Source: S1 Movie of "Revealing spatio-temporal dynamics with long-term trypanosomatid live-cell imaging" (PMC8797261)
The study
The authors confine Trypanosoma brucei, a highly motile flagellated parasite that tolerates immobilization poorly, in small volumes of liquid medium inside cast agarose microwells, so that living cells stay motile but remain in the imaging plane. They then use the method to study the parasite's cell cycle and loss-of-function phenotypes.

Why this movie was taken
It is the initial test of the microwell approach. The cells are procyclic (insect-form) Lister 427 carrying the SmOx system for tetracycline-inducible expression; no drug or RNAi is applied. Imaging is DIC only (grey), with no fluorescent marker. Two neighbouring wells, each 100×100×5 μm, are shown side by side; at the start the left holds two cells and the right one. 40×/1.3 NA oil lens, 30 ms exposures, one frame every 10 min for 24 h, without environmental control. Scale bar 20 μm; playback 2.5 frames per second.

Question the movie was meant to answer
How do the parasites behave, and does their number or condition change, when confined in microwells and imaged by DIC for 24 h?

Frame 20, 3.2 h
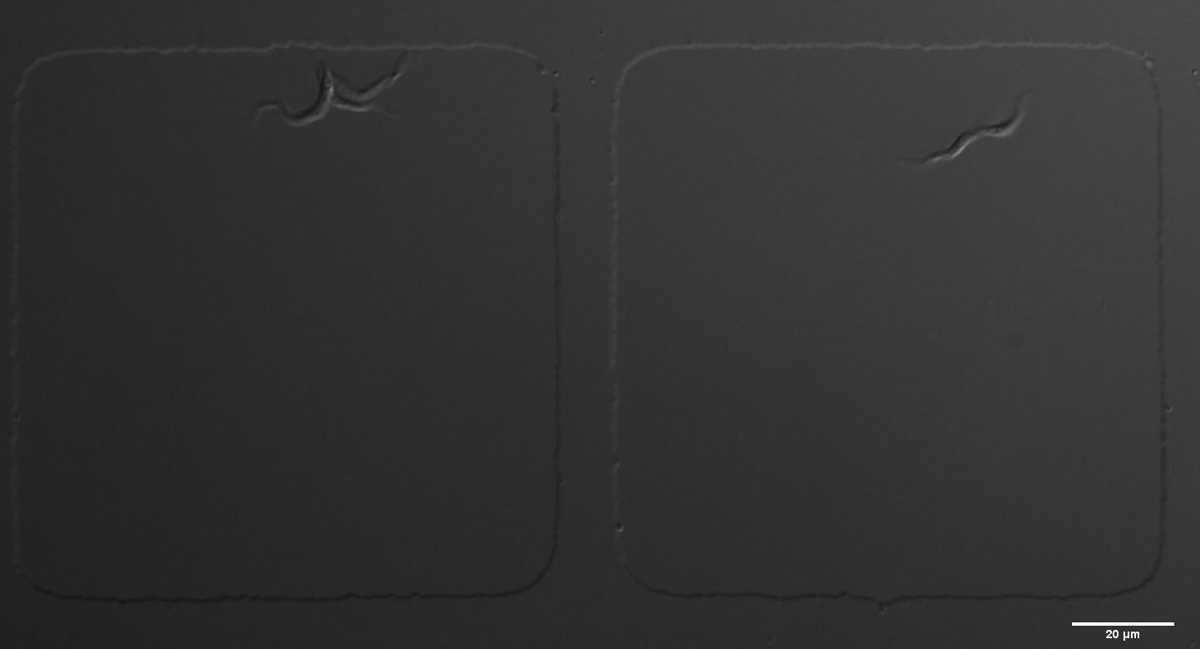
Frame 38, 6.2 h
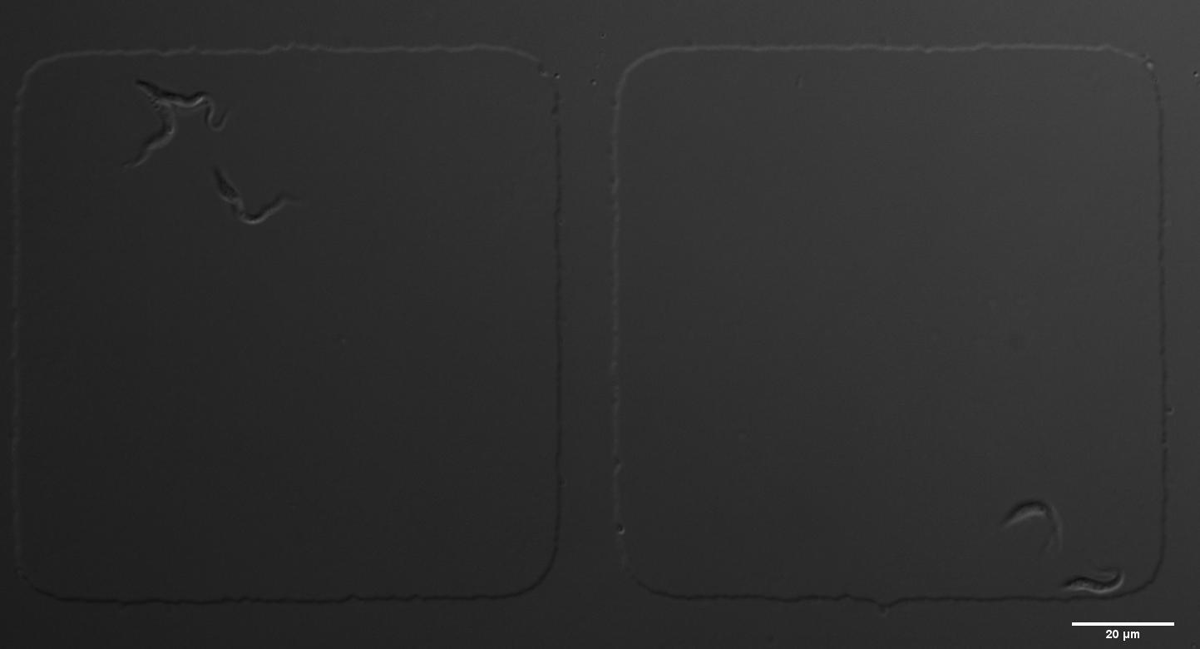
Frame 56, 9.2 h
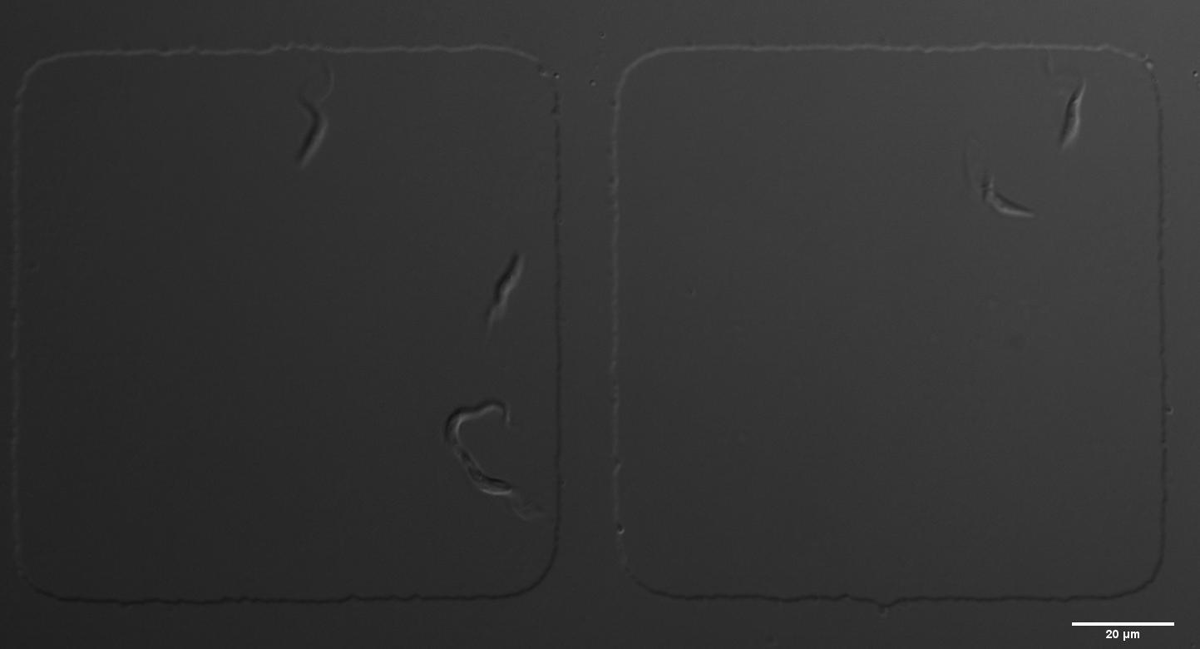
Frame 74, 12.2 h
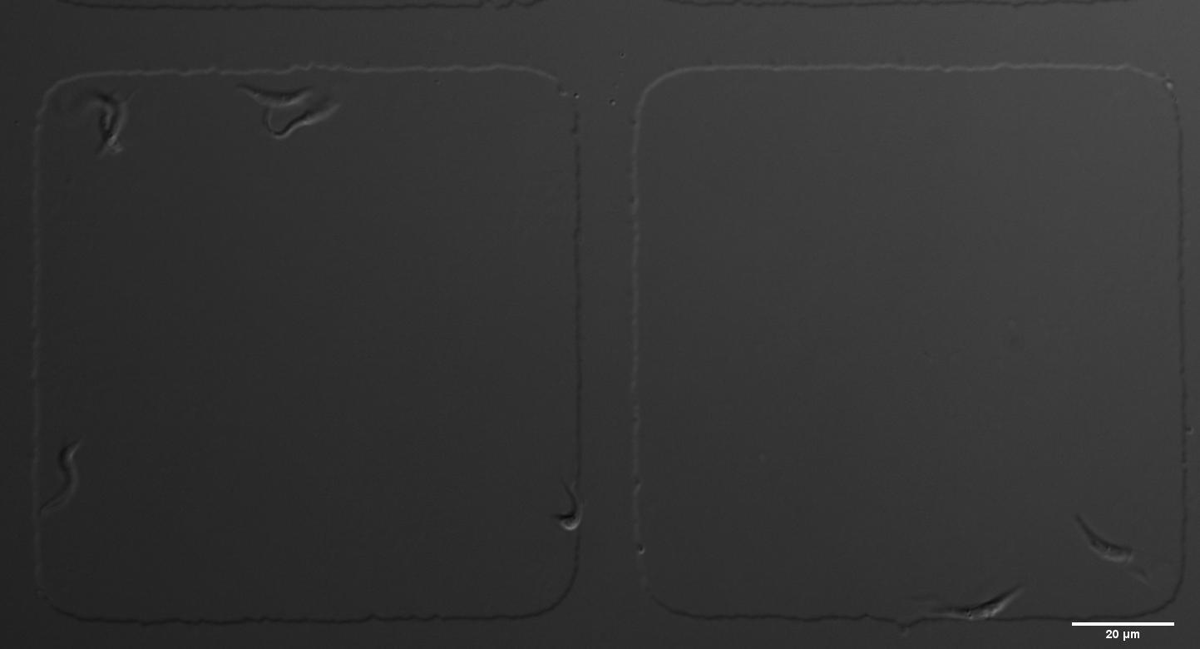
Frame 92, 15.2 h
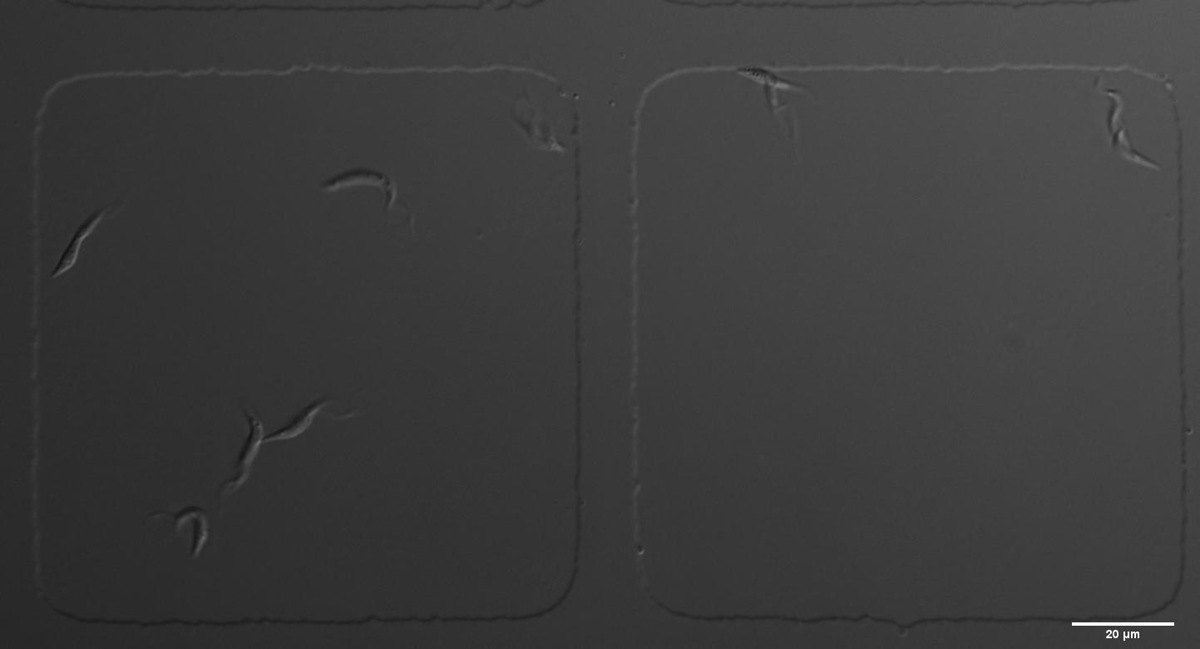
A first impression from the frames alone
Separated sisters meet far more often than expected and can remain in contact for up to about 50 min. Seen: after clear separation at 2.5-3.0 h, the sisters are found in contact or overlapping repeatedly, for example at 3.2, 3.3, 5.8, 6.8, 9.5, 11.5, 13.7, 14.3 and 15.0 h. The notes give contact in about a third of frames against about 5% when positions from different times are overlaid, with unbroken runs at 12.5-12.8 and 13.5-14.3 h. Known: cells swimming about 20 µm per second could cross a 100 µm well in seconds, so ten-minute coincidences should be independent unless something holds or guides the cells. Inference: reversible adhesion, flagellar entanglement, hydrodynamic trapping of near neighbours, or a shared preferred part of the well. The longest runs come late, as the sisters are larger and near division, so contact may depend on cell-cycle stage.

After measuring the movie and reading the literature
Separated sister trypanosomes often found touching tails
In one tiny well, two sister parasites that had divided and swum apart were touching in 24 of 73 snapshots where chance predicts two or three, and in about 16 of those 24 their rear ends met; a second well filmed in another movie agreed, a third did not.

What could not be tested comes first. Frames are 10 minutes apart, so contact lifetime is unknown. Adhesion, serum dependence and unrelated labelled pairs were not tested, polarity was scored unblinded, and S3 did not reproduce the effect.

A single procyclic trypanosome divides in the right-hand well and its daughters swim apart. The first reader noticed that they are later together too often. For this one pair that holds: they touch in 24 of 73 usable frames. Overlaying cells from different times in the same well, which keeps any liking for walls, predicts two or three. There is no excess of near misses, so the cells are not merely sharing a neighbourhood. Contact in one frame makes contact in the next likelier (0.52 against 0.24, p = 0.018). The run at 13.5-14.3 h is a run of snapshots; the pair moves up to 90 µm between them, so 50 minutes of unbroken contact is not shown. The rise with age is not significant (p = 0.13).

Close-ups add a polarity. In about 16 of 24 contacts the posterior tips meet with flagella pointing away; chance polarity was assumed, not measured. S4, with one fluorescent flagellum, agrees on frequency (about 22 of 76 after removing one false frame, against 6%) and, less strongly, on polarity: about 11 of 22, with two or three anterior contacts. S8 looks similar by eye, without a null. S3, the same strain at lower magnification, is at chance, about 2-4 of 47. So two measured pairs of three show it.

Forward-swimming cells lead with the flagellum, so tail-to-tail contact is not what collision predicts. I infer that posterior ends can stick reversibly. A division bridge is unlikely at separations up to 106 µm with none visible; a thin thread is not excluded. Three-cell posterior groups in the left well hint that sisterhood is not needed, but lineages were not tracked. The assay may be the cause: cells are resuspended in 'base' medium of unstated serum content, and procyclics without serum adhere.

The text passages and Figs 1, 3 and 6 that I examined do not mention it; Figs 2, 4, 5 and S1-S2 were not opened. The nearest work describes reversible flagellar fusion and posterior bridges before abscission. What remains new is re-contact of separated cells by their posterior ends, in two pairs, mechanism unknown.

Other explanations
(1) Residual cytoplasmic bridge after division: known at the posterior (PMC4159584), but cells are up to 106 µm apart between contacts and no bridge is seen in enhanced frames. 5%. (2) Invisible elastic thread between posterior tips that lets cells part and draws them back: fits polarity and sister pairs; against are about 100 µm separations and three-cell groups. Not excluded. 15%. (3) Shared preferred area or walls: the overlay null keeps occupancy and gives 3-4%. 5%. (4) Hydrodynamic trapping: expected a 2-10 µm excess, not found; not tested directly. 10%. (5) Flagellar entanglement or fusion: flagella mostly point away, but frames 66 and 88 of S4 do show anterior contact. 5%. (6) Remaining 5%: chance polarity or scoring bias. Assay-induced stickiness is a cause of adhesion, not an alternative: cells are resuspended in 'base' medium of unstated serum content and procyclics without serum adhere to surfaces (PMC4870996). Cell-cycle dependence: main p = 0.13; S4 6/37 early against 17/39 late, p = 0.013, but the cut was chosen after looking and the early count includes false frame 27. Kin recognition: no support.

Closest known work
Nearest, opened in passages: PMC4870996, procyclic pairs make contact and separate after 20 min to over 7 h, but by flagellar fusion; joined posteriors are taken as the sign of dividing cells; cells adhere to plastic without serum. PMC4159584: posterior bridge before abscission, and delayed abscission; a link before separation, not re-contact after. Left as new: snapshots of fully separated cells meeting again by posterior ends. Also opened in passages: PMC5570225, midgut clusters that join, synchronise and leave, no posterior contact in passages read; PMC2813273, contact-dependent groups on agarose; PMC7987620, lateral alignment in dense layers. PMC3928991 abstract only: flagellar contact of gamete-like cells. Nine searches of open titles and abstracts found no such report; full texts and closed papers were not covered.

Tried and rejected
Wall preference: not enough, by same-well overlay. Near-neighbour trapping: no 2-10 µm excess. Visible bridge: none; DIC could miss a submicron thread. Unbroken 50-min contact: not established. Cell-cycle trend in the main well: p = 0.13. Generality: S3 at chance. Errors found: S3 automatic contacts include wall and debris; S4 frame 27 is false; crops of early S4 frames in a check and of S8 frames 27 and 35 in a check missed the cells. S8 frames were chosen because they looked like contacts, and several are overlaps or posterior-to-side, so they are not a rate.

